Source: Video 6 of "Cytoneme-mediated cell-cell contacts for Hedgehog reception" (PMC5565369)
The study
The authors examine cytonemes (signalling filopodia) of Hh-producing posterior (P) cells and Hh-receiving anterior (A) cells in wing discs and living pupal abdomens.

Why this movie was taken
It images abdominal histoblasts in one living pupa, about 30 h after puparium formation, with a clone mutant for ptc (ptc16), the Hh receptor gene, just anterior to the A/P boundary. hh.Gal4 drives GMA-GFP, an actin marker, in P cells. Nuclear RFP (magenta) marks non-mutant nuclei; the clone lacks magenta. Panel A: nuclear RFP plus GMA Z-projection (inverted grey scale, signal dark). B: the same projection plus a lateral view of GMA (green), showing epithelial morphology. C: nuclear RFP plus lateral GMA (green). Anterior is left; histoblasts move down towards the dorsal midline, which is out of view. The paper notes dying larval epithelial cells nearby. Frames 30 s apart for 30 min; scale bars 10 µm.

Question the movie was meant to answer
How do filopodia from P cells behave over ptc mutant territory compared with wild-type territory?

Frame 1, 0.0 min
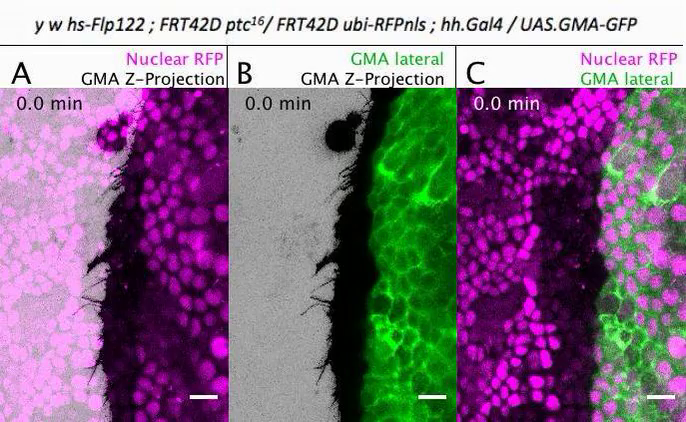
Posterior (P) histoblasts make Hedgehog (Hh), and anterior (A) histoblasts across the compartment boundary receive it through Patched (Ptc). Ptc captures Hh and, until bound, represses Smoothened; cells lacking it signal without ligand and cannot trap Hh. From other work, P cells send actin-based cytonemes along the basal side of the epithelium, where they can contact receiving cells (PMC8410076). The experiment asks whether Ptc on those cells affects how filopodia extend, persist or retract.

Here GMA marks actin only in P cells, so labelled protrusions should be theirs. The RFP-negative ptc clone lies widest along the middle of the boundary. RFP-positive, non-mutant A cells reach the boundary at the top; near the bottom they come within about 3 µm of the P sheet's edge, the clone narrowing to a strip beneath the sheet. Filopodia there cross mainly non-mutant cells, giving a second internal comparison. Brighter nuclei beside the clone may be its twin spot.

P cells already protrude into A territory. Projected GMA extends roughly 10–14 µm beyond the lateral P-cell outlines at mid-clone and near the bottom, but about 5 µm beside the upper wild-type cells, suggesting a basal actin sheet of uneven width, with single filopodia reaching further. One frame cannot show whether these are growing or stable. The round GMA-positive body, about 11 µm across, may be a hemocyte carrying P-cell material or a dying-cell remnant; RFP seen through it could belong to A nuclei in the same projection.

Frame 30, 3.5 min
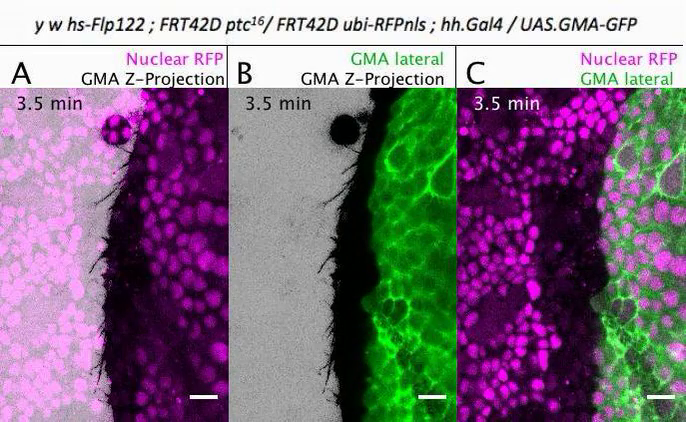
P cells keep replacing filopodia over the ptc clone while their basal sheet stays put. The long, thin filopodia near the clone's lower end, about 10 µm or more, shorten within the first 1–1.5 min, and the stout mid-clone protrusion gives way to thinner ones. At the clone's upper border a filopodium already present lengthens instead, from about 8 to 13–14 µm by 3 min, slanting from its base beside wild-type cells out over the clone. The lateral P-cell outlines barely shift, so this reflects local actin assembly and disassembly, not advance of the compartment. Losing Ptc therefore does not prevent extension or retraction.

Beside wild-type cells P cells do much the same: a curved process just above the clone lengthens and begins to shorten, and near the bottom, where RFP-positive cells lie close to the sheet, one keeps about 10 µm. The nearby round body obscures part of the upper stretch, which a thin process bridges to the sheet.

Within the P compartment, a few cells acquire rounder, GMA-rich cortices. This could be mitotic rounding, as histoblasts proliferate at this stage, or larval cells being displaced; a slight focal shift could also contribute.

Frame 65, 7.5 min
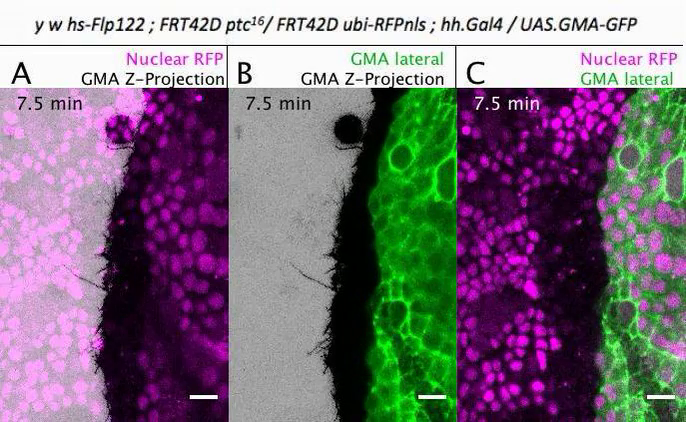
A P cell now sends out one exceptionally long filopodium at mid-clone: it is already about 8 µm long at 4 min and reaches roughly 18–19 µm by 7.5 min, while its base stays at the sheet edge. That is about 3 µm per minute, compatible with actin polymerising at the tip. In projection it crosses the rest of the ptc clone and its tip overlaps RFP-positive cells beyond it, so ptc mutant territory neither blocks elongation nor confines reach; contact cannot be judged. Meanwhile the filopodium at the clone's upper border shortens to bristles, so neighbours are not synchronised.

Over non-mutant cells near the bottom, P cells also replace filopodia: older ones shorten by about 6 min and a cluster then extends to roughly 10 µm by 7.5 min. Beside the upper wild-type cells, the thin process bridging the sheet and the round body now runs beneath the body; it may be a P filopodium or belong to that body.

The rounded P cells keep smooth, GMA-rich cortices and show diffuse RFP rather than a discrete nucleus. This favours mitotic rounding with nuclear envelope breakdown. The one farthest from the boundary is elongated, but no furrow is visible.

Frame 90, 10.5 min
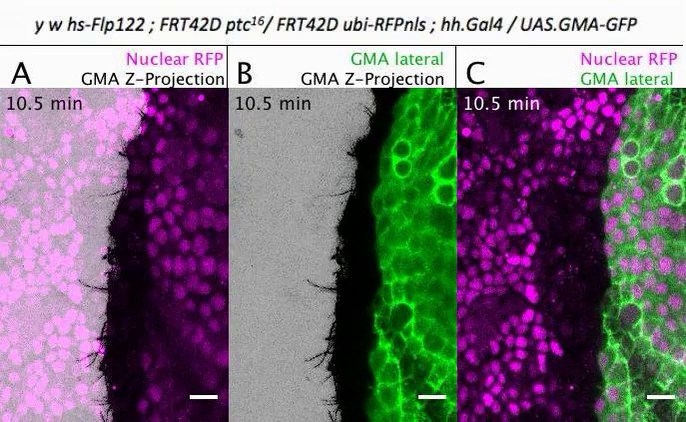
Two P cells complete cleavage, confirming that their rounding was mitotic. The cell farthest from the boundary is pinched by about 8.5 min. The one nearer the boundary is still oval then, constricts by 9.5 min and forms two round daughters by 10 min, probably through an actomyosin ring. Both pairs lie roughly parallel to the boundary; the rounded cell lower down has not divided.

Over the ptc clone, the exceptionally long filopodium bends sharply at 8 min and then retracts, slowly at first, from about 19 to 16 µm by 9 min, then faster to 11–12 µm by 10.5 min. Meanwhile a new one grows to roughly 9–10 µm along the clone's upper border. Near the bottom, branched or overlapping filopodia of about 10 µm persist over RFP-positive cells. Extension and retraction therefore continue side by side over both genotypes.

The round body shifts over the P sheet at 10 min and is gone from A territory by 10.5 min, favouring a mobile hemocyte over a fixed cell remnant. It leaves the RFP-positive nuclei seen through it behind, so these belong to A cells. The thin process beneath it shortens, leaving a stub on the sheet at the same place, so it was probably a P filopodium.

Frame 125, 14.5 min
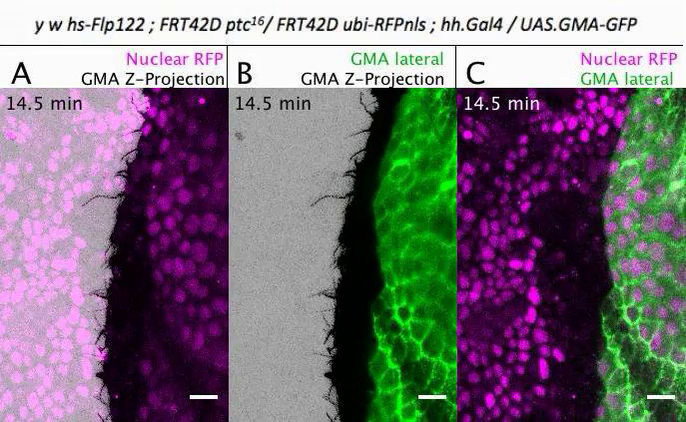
A third P cell divides while the earlier daughters rejoin the epithelium. The lower rounded cell elongates obliquely by 11 min, a GMA-rich partition builds across it between 11 and 12.5 min, and two daughters separate. One sits within a GMA-rich rim about 4–5 µm across; the other lies in the darker zone next to it. Rounding in this cell was therefore mitotic too. In the pair nearer the boundary, GMA concentrates at the shared interface by about 13 min, then both round cortices fade, fitting new junction formation and cortical relaxation. The other pair loses its rounded outlines too.

Over the ptc clone, P cells keep remodelling filopodia asynchronously. The long mid-clone one shortens to about 7 µm by 12 min and to a stub by 13 min, after which a thin filopodium extends from the same site. The one along the clone's upper border lengthens to about 15 µm by 11 min and holds near that length, with a bent tip.

Beside upper wild-type A cells, P cells now extend several curved filopodia of roughly 5–7 µm, and one near the top reaches about 10 µm at 13–14 min. Long reach is thus not exclusive to clone territory; lifetimes still need comparing.

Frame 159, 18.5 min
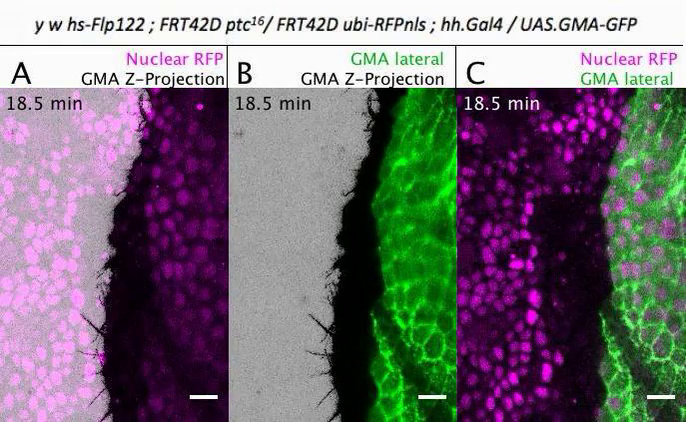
P cells retract their long filopodium at the clone's upper border and extend others at the clone's lower end and beyond it, as neighbouring protrusions cycle out of phase. The upper one stays roughly 15–17 µm long to about 15.5 min, then shortens steadily, bending and hooking, to a 5 µm remnant by 18.5 min. That is about 3–4 µm per minute, compatible with actin disassembly or rearward flow, though GMA cannot separate these. It had then lasted some 9 min. Lower down, several straight filopodia reach about 8–10 µm by 18.5 min: the uppermost crosses the last exposed part of the clone, while those below it lie over RFP-positive cells. Beside upper wild-type cells, the curved filopodia mostly shorten to bristles, though a small tangle remains near the top, so P cells retract them over either genotype.

In the P epithelium, the rimmed daughter of the latest division stays visible as a small outlined cell through 17 min, while bright junctions form between it and the darker zone holding its sister. This fits daughters taking up places in the epithelium. A GMA-poor diagonal band also lengthens beside it, perhaps a fold or cells outside the focal plane; a larger cell nearby becomes rounder but keeps a discrete nucleus.

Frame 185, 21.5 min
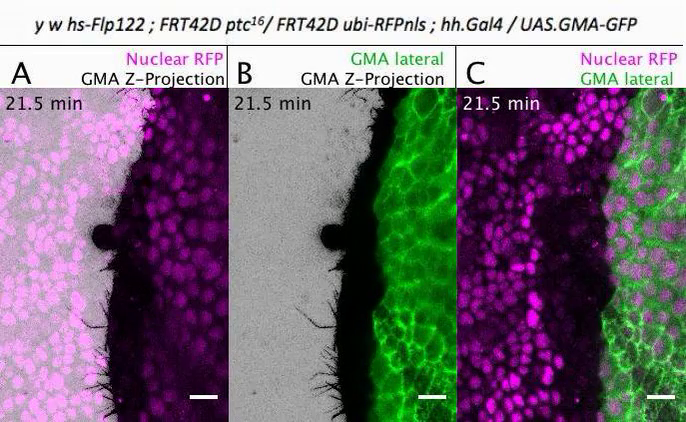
P cells now protrude most at the clone's lower end and over the non-mutant cells below it. The filopodium at the clone's lower end lengthens from about 10 to 17 µm, its tip over RFP-positive cells. It looks forked around 19.5–20 min, then only a single kinked process remains, so either a branch retracted or two filopodia had overlapped. The kink could mean that a distal part is held while the base moves, but adhesion is not visible. Below it, where RFP-positive cells lie close to the sheet, P cells extend a denser row of roughly 5–10 µm filopodia, so intense protrusion does not need Ptc-free neighbours. Beside the upper wild-type cells they carry mostly short bristles, except near the top, where a thin process extends over RFP-positive cells from about 20.5 min.

A round, GMA-positive body about 9 µm across emerges from the sheet edge over the upper clone between 19 and 20 min, then stays there. A hemocyte carrying P-derived material is likely, perhaps the one lost from view earlier; its mass should not be counted as a cytoneme.

The GMA-poor band fills with small outlined cells by 21–21.5 min, favouring a fold or focal change over a lasting gap. The larger rounded cell becomes more polygonal without dividing, so it was probably not entering mitosis.

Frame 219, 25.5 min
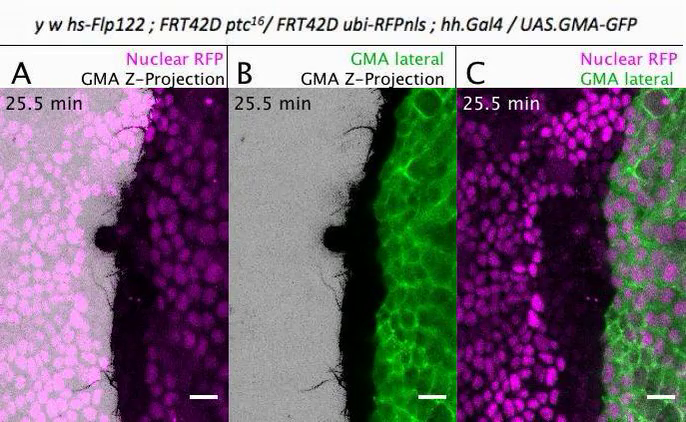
P cells now extend long filopodia over wild-type territory too, which argues against a simple link between length and missing Ptc. Near the top, a thin process over RFP-positive A cells reaches at least 15 µm at 23.5 min, hooks at 24.5 min and is gone by about 25 min; its base lies at or beyond the edge of view. Below it, another emerges by 23.5 min and grows to roughly 12 µm by 25.5 min, with a curved distal part. Near the bottom, a branched or overlapping process, also over non-mutant cells, reaches about 16 µm as the dense row around it thins.

At the ptc clone's lower end, the kinked filopodium shortens from about 22.5 min and is lost by 24.5 min, its shaft fading near the base before the distal part, so any distal attachment was temporary. Fine curved filopodia appear over the clone below the persistent round body.

In the P epithelium, one cell's GMA-rich borders draw together into a star-shaped junction, possibly apical constriction or neighbour rearrangement. The bright small-cell network fades while nuclei become clearer there, which a focal shift could explain.

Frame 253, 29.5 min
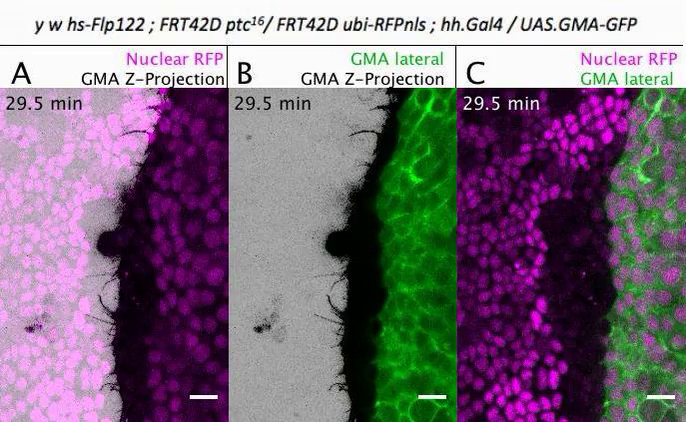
P cells keep one curved filopodium extended beside upper wild-type A cells, but change its length. It grows from about 12 µm at 25.5 min to roughly 15 µm at 26.5–27.5 min, then shortens to about 12 µm by 29.5 min, having lasted at least 6 min. It might be stabilised by adhesion or receptor contact, but one process cannot show that Ptc is responsible. Shorter filopodia emerge above it by 29.5 min.

Near the bottom, over RFP-positive cells, the branched process reaches its greatest length, about 17–19 µm, at 26 min, then buckles at 26.5 min and shrinks to small hooks by 28–29.5 min. Filopodia over non-mutant cells thus include a lasting and a quickly collapsing example. Over the ptc clone, P cells extend several filopodia below the round body, one curved and another thin and fairly straight, roughly 10 µm long.

Separate GMA-positive specks appear well inside A territory at about 26 min and grow into a granular cluster. They lack a visible link to P cells, so a hemocyte carrying P-derived debris is likelier than a cytoneme tip.

The star-shaped P junction weakens by 27.5 min, then a bright curved border develops there, favouring junction remodelling over steady constriction, though focus may contribute.

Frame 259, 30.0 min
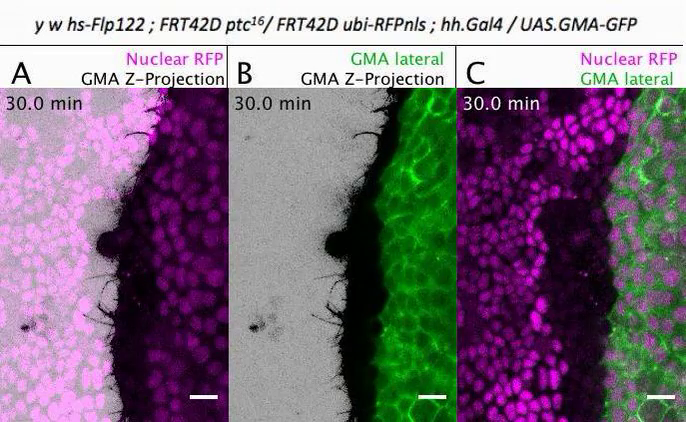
P cells are still remodelling actin over the ptc clone as the movie ends, while the long filopodium beside wild-type A cells shortens only slightly. Below the round body, the broad curved process becomes thinner along its arc, while its neighbours thicken and spread from a shared base. Projection overlap prevents separating branching from regrouping. The small hooks farther down, over non-mutant cells, shorten to bristles.

The curved wild-type filopodium keeps its shape at about 11 µm, so it has lasted at least 6.5 min. The exceptional mid-clone filopodium lasted roughly 9 min, as did the one along the clone's upper border, so P cells can sustain long protrusions over either genotype. Reach also overlaps: about 19 µm at mid-clone against 17–19 µm over non-mutant cells near the bottom. Ptc's effect on frequency or lifetime needs counts from more filopodia and animals.

The detached GMA cluster in A territory becomes more compact, still favouring debris carried by a hemocyte. The bright curved P junction weakens as surrounding outlines sharpen, which may be focal drift rather than rapid junction loss.

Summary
Posterior (P) histoblasts make Hedgehog and send actin filopodia from a basal sheet toward anterior cells, which normally receive it through Ptc. Over the ptc clone, P cells kept extending and retracting filopodia throughout. A mid-clone filopodium emerged by 4 min, reached 18–19 µm at 7.5 min, bent at 8 min and was a stub by 13 min. Another along the clone's upper border stayed near 15 µm from 11 to 15.5 min and had retracted by 18.5 min; a third at the clone's lower end reached 17 µm at 21.5 min and was lost by 24.5 min. Neighbours changed out of phase, suggesting local control of actin.

Non-mutant anterior cells adjoin the P sheet at the top and near the bottom. There, too, filopodia cycled: about 10 µm near the bottom at 7.5–10 min and near the top at 13 min, at least 15 µm near the top at 23.5 min, about 15 µm in a curved one at 26.5 min, and 17–19 µm near the bottom at 26 min. Meanwhile three P cells divided (8.5–12.5 min), while the compartment boundary moved little.

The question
The movie answers this partly. P cells extend and retract filopodia over ptc mutant territory, so Ptc on the underlying cells is not required for either step. No clear difference from wild-type territory is visible: the longest filopodia were similar (about 19 µm at mid-clone, 7.5 min; 17–19 µm over non-mutant cells, 26 min), and long ones lasted about 9 min over the clone and at least 6.5 min in the curved wild-type example, still present at 30 min. One wild-type process near the top, by contrast, was gone within about 5 min. This is one animal, the upper wild-type stretch was obscured until 10.5 min, long filopodia often cross from one genotype to the other in projection, and small differences in frequency or lifetime would need counts. The movie shows no Hedgehog transfer or receptor contact.

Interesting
1. The basal actin sheet reaches about 13 µm beyond the lateral P outlines at mid-clone but only 5–7 µm beside upper wild-type cells (0 and 30 min). It narrows to 8–9 µm at the clone's upper end and is 10–13 µm wide near the bottom, where its edge lies close to RFP-positive cells, so width does not simply follow genotype. Tissue tilt is a rival explanation. Compare optical cross-sections with control clones lacking only RFP.

2. Round GMA-positive bodies leave and appear at the sheet edge (10 and 19–20 min), and a detached GMA cluster grows within anterior territory (26–30 min). Similar round bodies appear in the paper's control pupa without a clone, so they need not reflect loss of Ptc. Hemocytes may be carrying P-derived debris. I am moderately confident; dying-cell remnants remain possible. A hemocyte marker with a death reporter would test this.

3. Long filopodia over both genotypes bend sharply or hook as they shorten (8, 17.5, 24.5 and 26.5 min). A tip held while the shaft loses tension could do this, or simple buckling. From other work, extra Ihog stabilises cytonemes (PMC8410076), so adhesion along the shaft is plausible. Confidence is low; image A-cell membranes and sever shafts to see whether tips stay put.

